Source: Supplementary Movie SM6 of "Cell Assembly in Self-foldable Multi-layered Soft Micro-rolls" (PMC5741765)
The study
The authors make thin, transparent two-layer films of silk fibroin and parylene-C that roll up into tubes (micro-rolls) when an alginate layer beneath is dissolved with EDTA. Cells lying on the film are enclosed, cultured and observed inside the tube.

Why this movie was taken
To examine primary heart cells, isolated from embryonic day 18 Wistar rats, kept inside micro-rolls. The movie has successive segments. The first is labelled as a raw colour movie of embedded cardiomyocytes inside micro-rolls (transmitted light, scale bar 100 µm). The last is green fluorescence (scale bar 10 µm), probably Fluo-4, a dye that brightens when intracellular calcium rises; the dashed lines probably mark the roll edges. A black-and-white segment, if present, is probably a displacement map made by subtracting the average image of the stack, so that intensity reports movement. "1×" is printed and probably means real-time playback; no clock is visible in the frames checked.

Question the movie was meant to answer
Do the enclosed cells show movement or calcium changes over time, and how does any activity compare between different places along the roll?

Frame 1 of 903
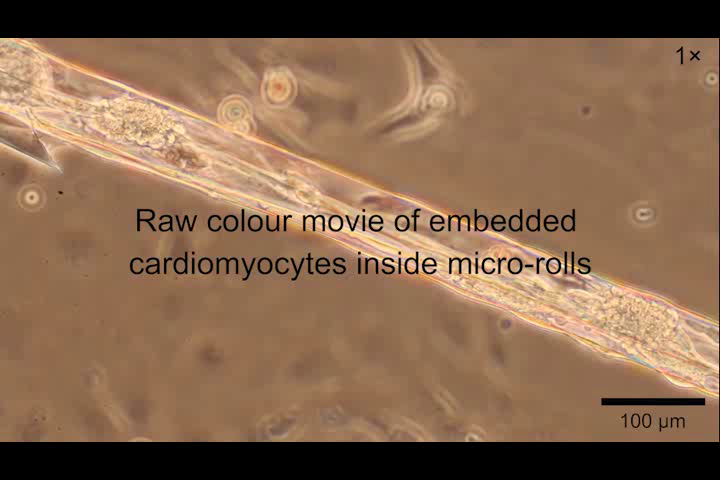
Heart cells from embryonic day 18 rats are living inside a silk fibroin–parylene tube roughly 60–70 µm wide, which confines them to a narrow strip of tissue. They have gathered into at least three dense, granular aggregates, two near one end of the visible roll and another about 500 µm along, with elongated cells or processes stretched lengthwise between them. That arrangement probably reflects cells adhering to one another and aligning with the wall. The preparation probably also contains fibroblasts, and shape alone does not tell them from myocytes here. Outside the roll, blurred spread and rounded cells lie at another focal depth.

In cardiac myocytes generally, an action potential opens L-type calcium channels. The entering calcium triggers further release from the sarcoplasmic reticulum, still immature at this age, and calcium binding to troponin lets myosin pull on actin. Pumping and Na⁺/Ca²⁺ exchange then lower calcium, and the cell relaxes. Some immature myocytes fire spontaneously, and gap junctions can pass that excitation to neighbours.

The movie asks whether the enclosed cells move or show calcium changes, and whether separate sites act together. The cells look intact and organised, but a single still cannot show beating, and continuous tissue between aggregates would not prove electrical coupling.

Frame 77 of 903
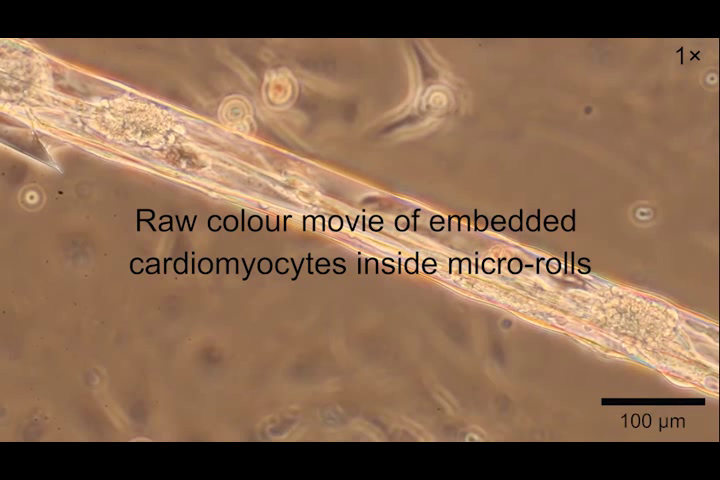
The enclosed heart tissue is already beating, with movements of only 1–2 µm that are easy to miss by eye. Around frames 9 and 67–69 the two well-separated aggregates contract: tissue on either side of each draws together along the roll, by about 2 µm at the near aggregate and 1 µm at the far one, then springs back within about ten frames. Both begin within about a frame of each other. The contractions are some 57 frames apart, roughly two seconds at an ordinary video rate.

Around frame 41, midway between them, the whole visible roll moves sideways by nearly 1 µm without drawing together anywhere. Tissue beating elsewhere may be pulling the roll while the myocytes in view fail to respond, a two-to-one response, or respond too weakly to show. Rounded cells outside twitch once per beat, every 29 frames, about ten frames after the roll starts to move, while the blurred background stays still, so this is not stage or camera shake. The matched timing of the aggregates fits electrical coupling, but a common driver is also possible.

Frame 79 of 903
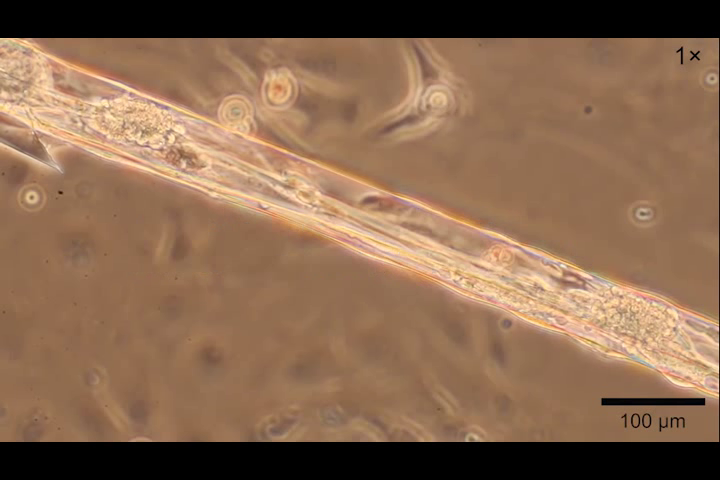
The cells are finishing relaxation after a contraction. Two frames last less than a tenth of a second at ordinary video rates, so only a small remainder of recoil is left: the tissue around the near aggregate has almost returned to its resting length, and the rounded cells outside are just past the peak of their own twitch.

With the caption gone, the middle of the roll shows that the two well-separated aggregates are joined by a lengthwise bundle of elongated cells or processes, with a granular strip of cells along one wall leading into the far aggregate. A small rounded cell or pair lies near the opposite wall, probably poorly spread, though dying or dividing cells can look similar. The bundle supports the earlier reading that cells align along the tube. It could carry excitation if its myocytes share gap junctions, or simply transmit pull mechanically if it is mostly fibroblasts. Movement at both aggregates with a consistent delay would favour a connection, but matched timing alone would not tell these routes apart.

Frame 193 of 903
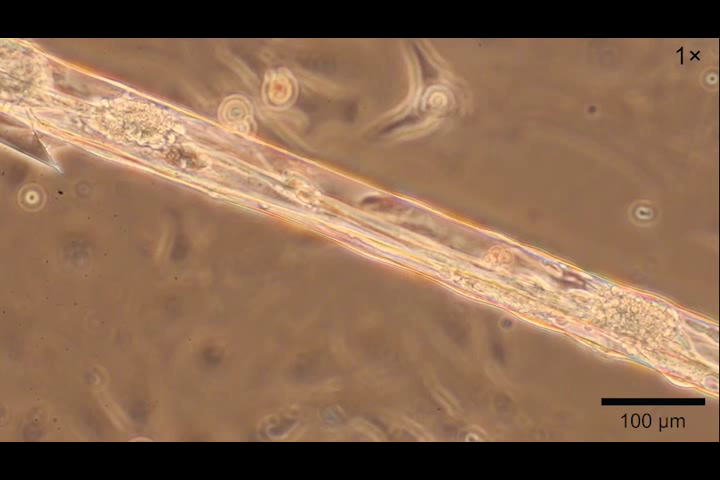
The enclosed tissue keeps beating in the same alternating pattern. The near and far aggregates contract together around frames 125 and 183, again 57–58 frames apart, with tissue on either side of each drawing in by 1–2 µm and recoiling within about ten frames. Their onsets differ by less than a frame, about 30 ms at an ordinary video rate, across 500 µm. In neonatal rat heart monolayers an impulse travels 10–14 cm per second [PMC6438583], which would cover that distance in about 5 ms, so conduction along the bundle is compatible with the timing but is not shown by it.

Between these contractions, near frames 99 and 155, the roll again shifts sideways by nearly 1 µm almost as a rigid body. A steady driver every 29 frames, answered by the myocytes in view on alternate beats, would explain both kinds of movement. The rounded cells outside follow every beat by about ten frames, so they share the rhythm. The tissue shows no lasting contracture or detachment, and returns to its resting position each time.

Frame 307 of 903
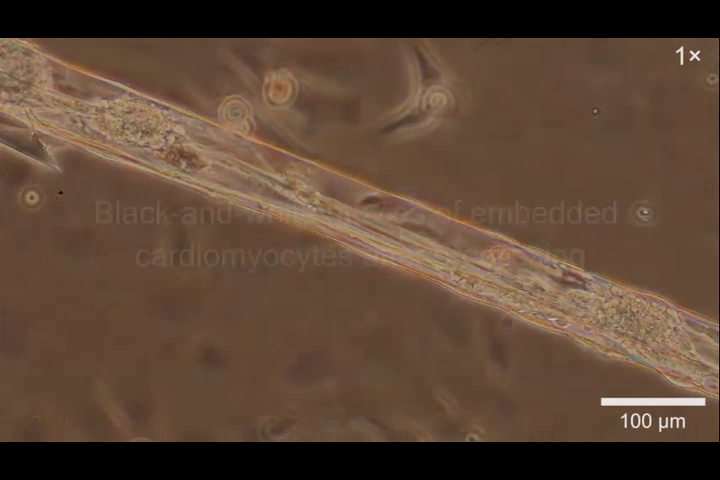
The heart tissue breaks its alternating pattern: the aggregates contract around frame 240 and again around frame 271, on two successive beats about 30 frames apart, instead of skipping one. Before that, near frame 213, the roll made its usual sideways shift of about 1 µm without local shortening. The myocytes in view can therefore follow the faster rhythm at least once, which fits an intermittent two-to-one response better than a fixed two-second pacemaker. Incomplete recovery of excitability or weak coupling to the driver could cause the skipped beats, but nothing here reports voltage.

Both aggregates start each contraction within about a frame of each other, and the rounded cells outside still twitch once per 29-frame beat. The tissue stays attached and returns to rest each time. The overall dimming is an edit fading into the black-and-white segment, not a response of the cells. A map with the average image subtracted would make these micrometre movements visible, but it would not separate myocytes that contract from fibroblasts or strands dragged by them.

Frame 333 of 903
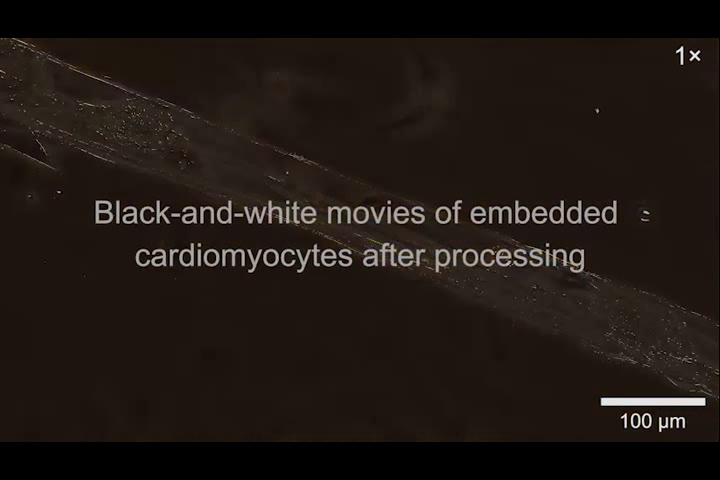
The enclosed tissue shows a beat through the fading image. Around frames 309–317, as the processed movie is blended in, extra signal appears together in the near aggregates, the far aggregate and along the roll wall, then weakens, while most of the bundle between them stays fainter. If this is average-subtracted displacement, granular cells and wall are away from their mean positions, as the micrometre-sized contractions in the raw recording would produce. If the processed movie starts again from the beginning of that recording, this is its first contraction.

The rounded cells outside show crescents only afterwards, the order in which they followed each beat in the raw segment, so whole-field shaking is a poor explanation. Fine edges weigh heavily in such a map, so bright specks need not be the strongest contractors, and the changing blend makes the pulse's size unreliable. Both aggregates brighten within the same few frames, too close for a lead to be assigned.

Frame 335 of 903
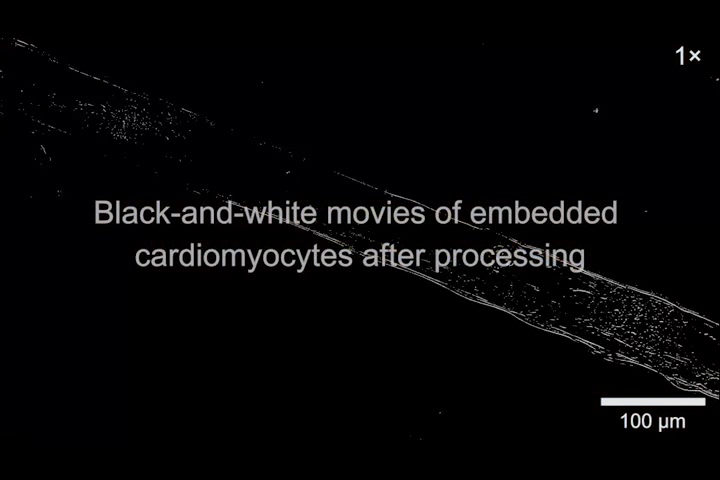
The enclosed tissue now shows displacement concentrated at two places, though the abrupt change from the last frame is mostly the blend giving way to the processed map and cannot be timed as a beat. If intensity reports departure from the average position, granular cells in the near and far aggregates are both slightly displaced. The bundle between them gives little signal, and almost nothing registers outside the roll, which favours local movement over whole-field shaking.

The far half differs most: its aggregate is densely speckled and both walls beside it show long, nearly continuous lines. The raw recording showed the whole roll shifting sideways between local contractions, and such a shift would light up wall edges in just this way, starting here at the far half. Myocytes may be pulling the thin film, although a high-contrast wall edge would show up after even a tiny passive shift. Signal at both sites in one frame does not establish simultaneous contraction, since one could be shortening while the other relaxes.

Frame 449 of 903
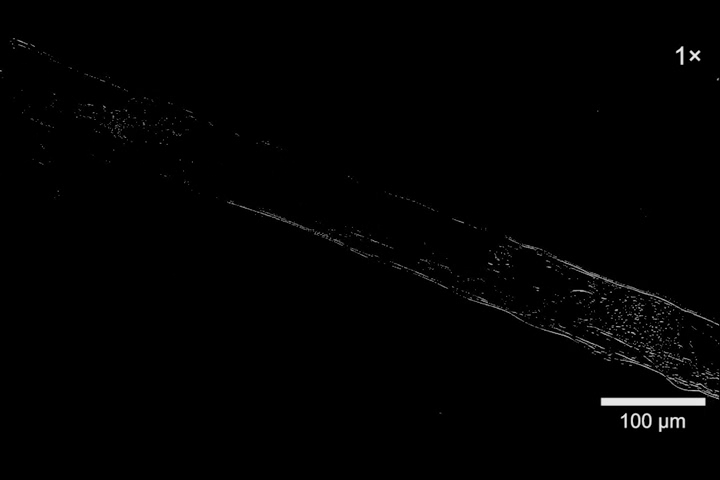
The enclosed heart tissue beats rhythmically, in two alternating forms. Large surges of displacement fill both aggregates and the bundle strands around frames 369 and 427, about 58 frames or roughly two seconds apart at an ordinary video rate. Weaker, more wall-weighted pulses fall between them, near 343 and 401, so some movement comes about every 29 frames. The large surges match the local contractions in the raw recording and the weaker ones its sideways shifts. The sequence fits the raw clip delayed by about 302 frames, so these are probably the same beats after processing, not new ones.

At each large surge both aggregates peak within about two frames and the bundle lights up as long strands. Coupling through gap junctions would fit, but so would mechanical pulling. In the weaker pulses the far aggregate brightens about five frames before the near one, as though a sideways pull travels along the roll. The current far-wall signal, with the near aggregate weak, is probably the start of another such shift. Rounded cells outside light up once per beat, a few frames after the aggregates.

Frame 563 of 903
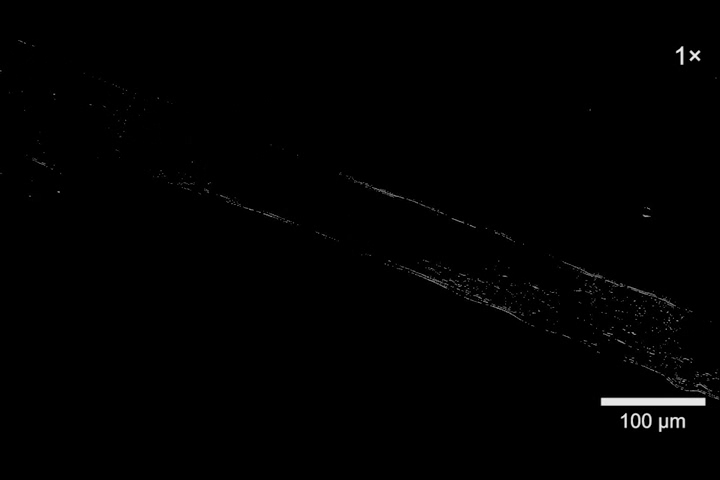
The heart tissue keeps its alternating rhythm. Two more large surges come around frames 483 and 543, with weaker pulses near 459 and 517 between them, so the tissue contracts about every two seconds at ordinary video rates while some movement recurs twice as often. As before, the large surges correspond to local shortening in the raw recording and the weaker ones to sideways shifts of the whole roll.

In the large surges the near and far aggregates and the bundle strands brighten together, then fall close to background within 19 frames, well under a second. These brief peaks are shortening and the fall, including the weak signal now, is relaxation, presumably as calcium is cleared. A shared pacemaker coupled through gap junctions could explain the repeated match between sites, and a driver answered only on alternate beats would explain the weaker pulses, but tissue and film pulled by one active region remain possible. Rounded cells outside also move once per beat, a few frames after the aggregates, and so share the rhythm. They may be beating myocytes on the dish, or dragged by the flexing roll.

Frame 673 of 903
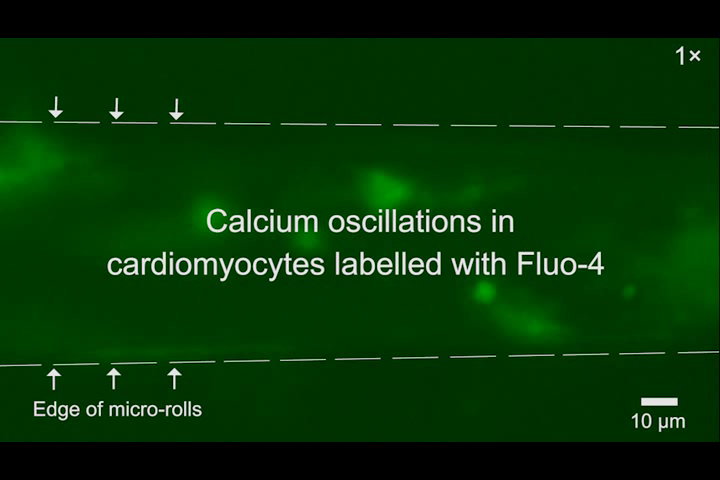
The heart cells now give direct evidence of calcium change. The caption confirms Fluo-4 in a closer view of a roll, probably another field, so these signals cannot be matched to the earlier beats. Before the cut, both aggregates and the bundle strands surged at frame 573, only 30 frames after the last large surge and a full beat earlier than the two-second rhythm predicted. A weaker pulse followed near 603. The tissue can thus contract on successive beats, as it did once late in the raw recording.

In the new view, the triangular cell, the elongated cell near one wall and a rounded cell farther along dim strongly after about frame 645, and a small central cell dims more slowly. Their earlier rise is confounded by the fade-in, but the fall comes after the fade has ended and so is probably real. Calcium is probably being pumped back into the sarcoplasmic reticulum and extruded by Na⁺/Ca²⁺ exchange.

A rounded cell beside the elongated one barely changes, so it may be a non-myocyte, a quiescent myocyte or a damaged cell. Blurred signal from a cell at one end of the view rises around frame 671 while the others are at their lowest, hinting at imperfect synchrony.

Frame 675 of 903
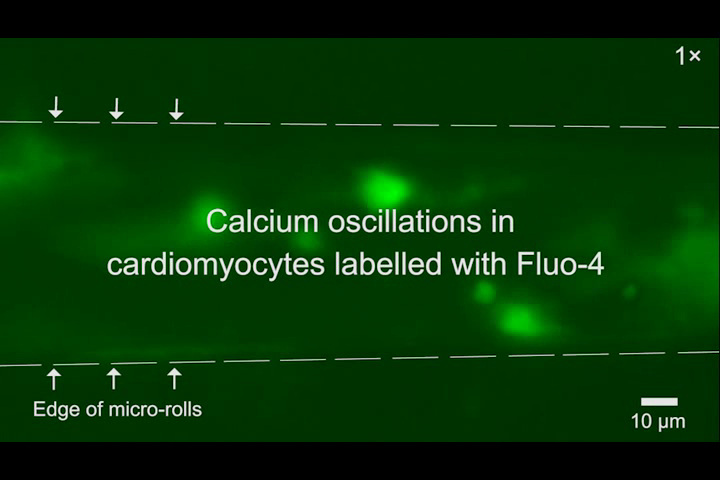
Calcium rises abruptly across several heart cells. Over two frames, less than a tenth of a second at ordinary video rates, Fluo-4 brightens strongly in the triangular cell and in the elongated cell near the wall, about 50 µm apart. The rounded cell beside the elongated one stays nearly constant, so a lamp change is unlikely; a focus shift could add a little.

Such a fast rise fits an action potential opening L-type channels and triggering sarcoplasmic reticulum release, and marks both as probable myocytes. Their shared timing suggests common excitation, perhaps through gap junctions and cells too dim to see. Conduction in cardiac tissue would cross 50 µm in about a millisecond or less, so the leader cannot be identified.

The rounded cell farther along is already more than half way up, blurred tissue at the far end of the view has brightened too, and the small central cell has begun to rise. The cell at the other end, which rose just before, is already past its brightest. This strengthens the hint of imperfect synchrony, from delayed conduction or separate pacemakers. Repetition is still needed to show oscillation.

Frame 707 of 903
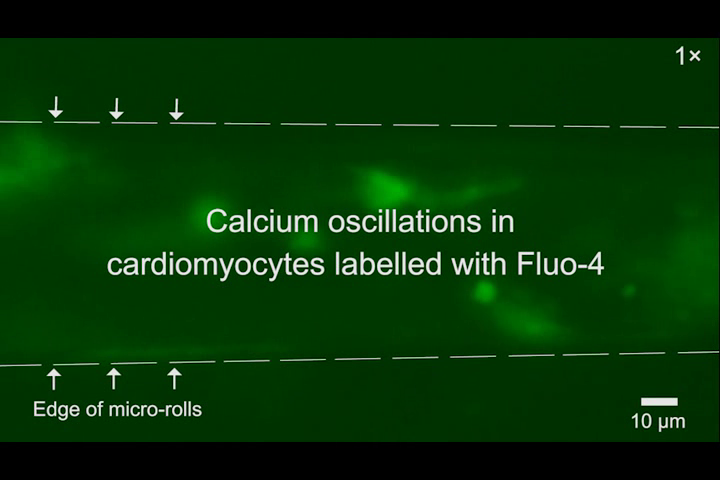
The heart cells clear the calcium they have just released. Fluo-4 in the triangular and elongated cells stays high for about five frames, then falls most of the way by 16, roughly half a second at ordinary video rates. A near-instant rise and slower decline fit sudden channel-gated release followed by pumping and Na⁺/Ca²⁺ exchange. With the earlier fall, the elongated cell has now cycled more than once, supporting oscillation, though not yet a period.

The elongated cell's signal begins compact and then looks longer. Relaxation after shortening would explain this, but so could calcium spreading outward or movement through focus. The nearby rounded cell remains nearly steady, arguing against a whole-field focus change.

The other rounded cell and the small central cell peak a few frames later, the central cell last. Now the end cell is bright again and the triangular cell has just started to rise while the elongated cell is still low. This may be a real order of activation or simply the first instant of a shared upstroke.

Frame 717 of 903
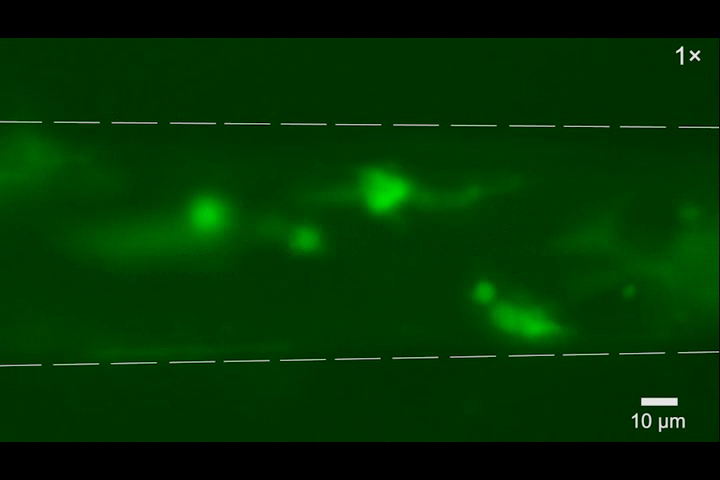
The heart cells start a second calcium release, showing that their Fluo-4 signal oscillates. The triangular and elongated cells surge together about 34 frames after their previous surge, a little over a second at ordinary video rates, though one interval cannot establish a steady rhythm. Both then start a slower decline, fitting repeated channel-triggered release and clearance. The steady rounded neighbour again argues against a lamp change.

The elongated cell rises within two frames of the triangular one, so the two are nearly synchronous. The other rounded cell and small central cell again reach their peaks later. The end cell is already fading as the others rise because it brightened a few frames before them, as it did last time, which suggests a repeatable lead from an earlier position in the activation path.

The elongated cell is again compact first and longer a few frames later while calcium remains high. Simple relaxation now fits less well than outward calcium spread or movement through focus.

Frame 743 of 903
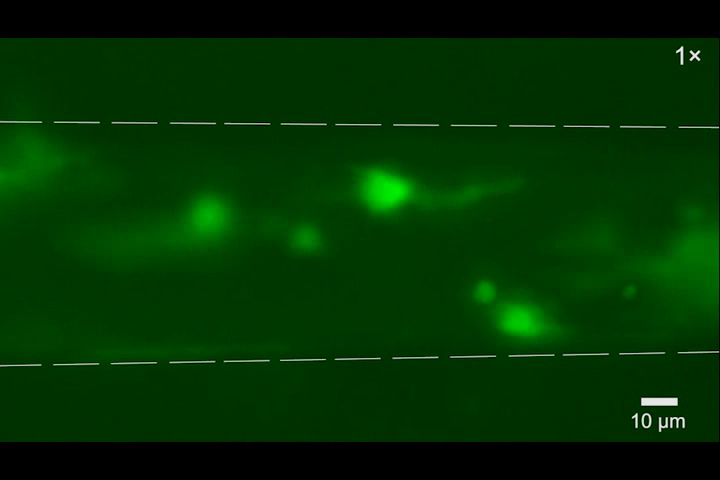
The heart cells finish clearing the second calcium load and fire a third, so their oscillation now looks rhythmic. Fluo-4 falls gradually in the triangular and elongated cells, then surges in both within four frames, about 34 frames after the last upstroke, the same interval as before and a little over a second at ordinary video rates. Slow decay and abrupt rise again fit pumping and Na⁺/Ca²⁺ exchange followed by channel-triggered release. The matched timing favours a shared pacemaker, though the coupling route remains unseen.

The steady rounded neighbour still does not cycle. The other rounded cell is a little over half way up and the small central cell is less far along, repeating their slower rise. The end cell again brightens first, about two frames before the triangular cell, so its apparent opposite phase is better explained by an earlier rise and decay.

The base of the triangular cell's process brightens suddenly and in blocks during the decay. Video compression produces steps like this, so I do not read it as local calcium release.

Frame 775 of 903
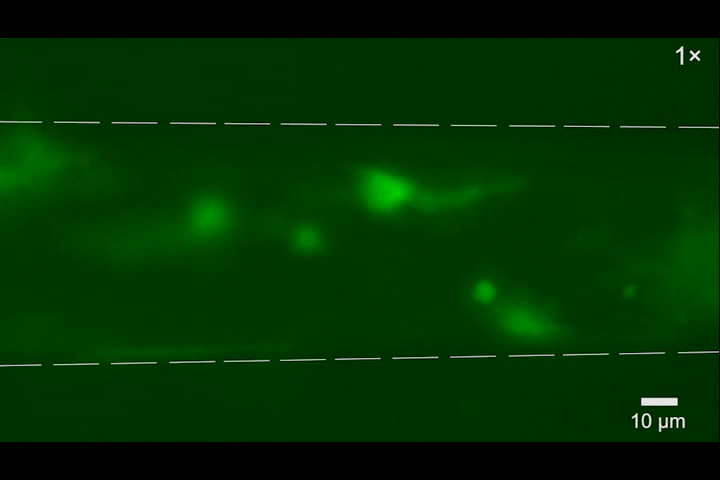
The heart cells clear their third calcium load and begin a fourth release on schedule, so the rhythm now holds over three nearly equal intervals of about 34 frames, a little over a second at ordinary video rates. Regular repetition favours a stable pacemaker, in view or elsewhere, over random calcium release.

Fluo-4 stays high for about five frames, then declines over roughly twenty in the triangular and elongated cells, as pumping and Na⁺/Ca²⁺ exchange would produce. The small central cell peaks late and holds its signal longer, which could mean slower release, delayed excitation or slower clearance. Now the triangular cell is partway up and the elongated cell is only starting, while the end cell is already bright, supporting its early rise. The rounded neighbour again stays almost constant in brightness, but it shifts by about half a micrometre and returns on each beat. The shift is greatest about eight frames after the calcium upstroke, as if tugged by the contracting cell beside it.

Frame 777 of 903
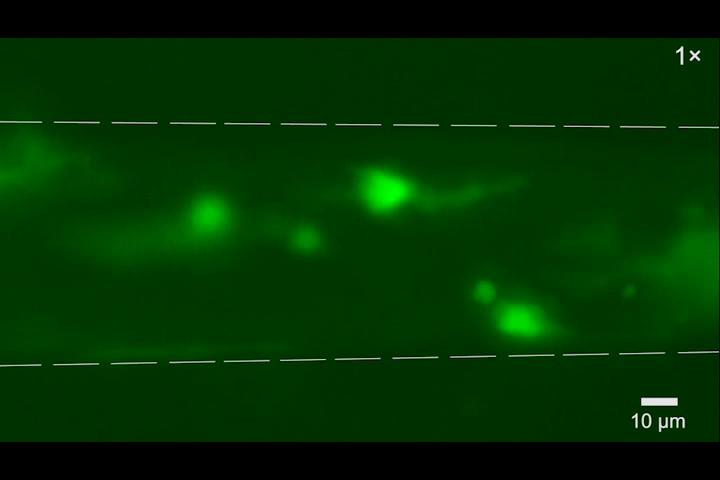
The heart cells complete the upstroke of their fourth calcium release. Fluo-4 in the elongated cell makes most of its rise within these two frames, less than a tenth of a second at ordinary video rates, while the triangular cell, already partway up, climbs to a similar brightness. The elongated cell therefore trails slightly, but by less than a frame, which could reflect a short conduction delay or simply a slower start of release.

The early end cell is already dimming as blurred tissue at the opposite end brightens. The other rounded cell, lying between the end cell and the triangular cell, has made most of its rise, and the small central cell is about half way up. Apart from the end cell's lead, the cells in view thus fire nearly together and differ more in how fast they brighten than in when they start. This order does not fit a simple wave along the roll, though unseen cells could connect them. The steady rounded neighbour again argues against a lamp change.

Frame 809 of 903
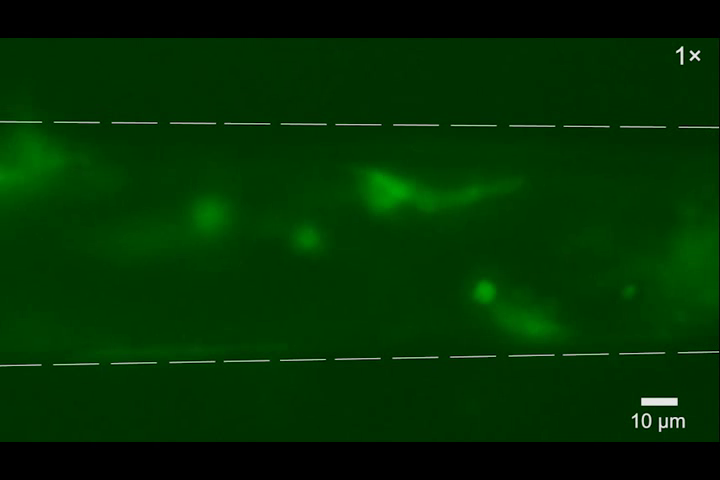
The heart cells clear their fourth calcium load and begin a fifth release on time. The end cell flares first, about 34 frames after its previous rise, and the triangular cell is just turning upward while the elongated cell is still at its lowest. This repeated order supports a stable activation sequence, though the end cell need not be the pacemaker.

Fluo-4 in the triangular and elongated cells drops most within about 11 frames of the peak, then flattens or creeps down. Fast sarcoplasmic reticulum uptake followed by slower extrusion could produce this shape. The small central cell again holds its signal longest.

The rounded neighbour, which I called steady, is dimmer and softer just after the surge, shifts by about half a micrometre, and then sharpens and returns as the elongated cell dims. It is probably nudged through focus by contraction next to it, so local movement contributes to these signals.

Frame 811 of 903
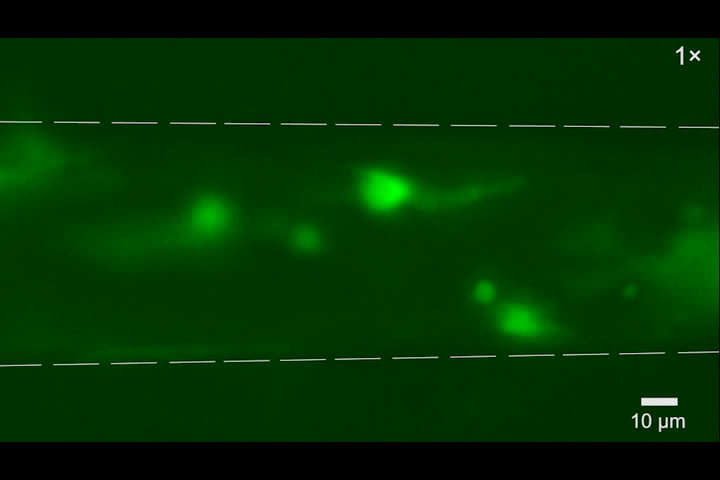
The heart cells complete the upstroke of their fifth calcium release. Within two frames, less than a tenth of a second at ordinary video rates, Fluo-4 surges in the triangular cell's body and in the elongated cell, about 34 frames after the last surge. Blurred tissue at the far end and a faint lengthwise band beside the other rounded cell brighten too. These out-of-focus cells could be part of the unseen route that carries excitation, though junctions are not visible.

The elongated cell's signal becomes compact and moves about 2 µm toward its rounded neighbour, which has hardly moved and softens only slightly. Calcium rising first in the cell body is therefore at least as likely as shortening, which in beating heart cells generally starts after calcium begins to rise [PMC5754453].

The end cell has begun to dim after rising about four frames before the others. It has led every release so far, with the abrupt rise and slower decay of a calcium transient, so its early firing looks genuine although blur still leaves room for movement. The small central cell has started to rise but is less than half way, repeating its slower upstroke.

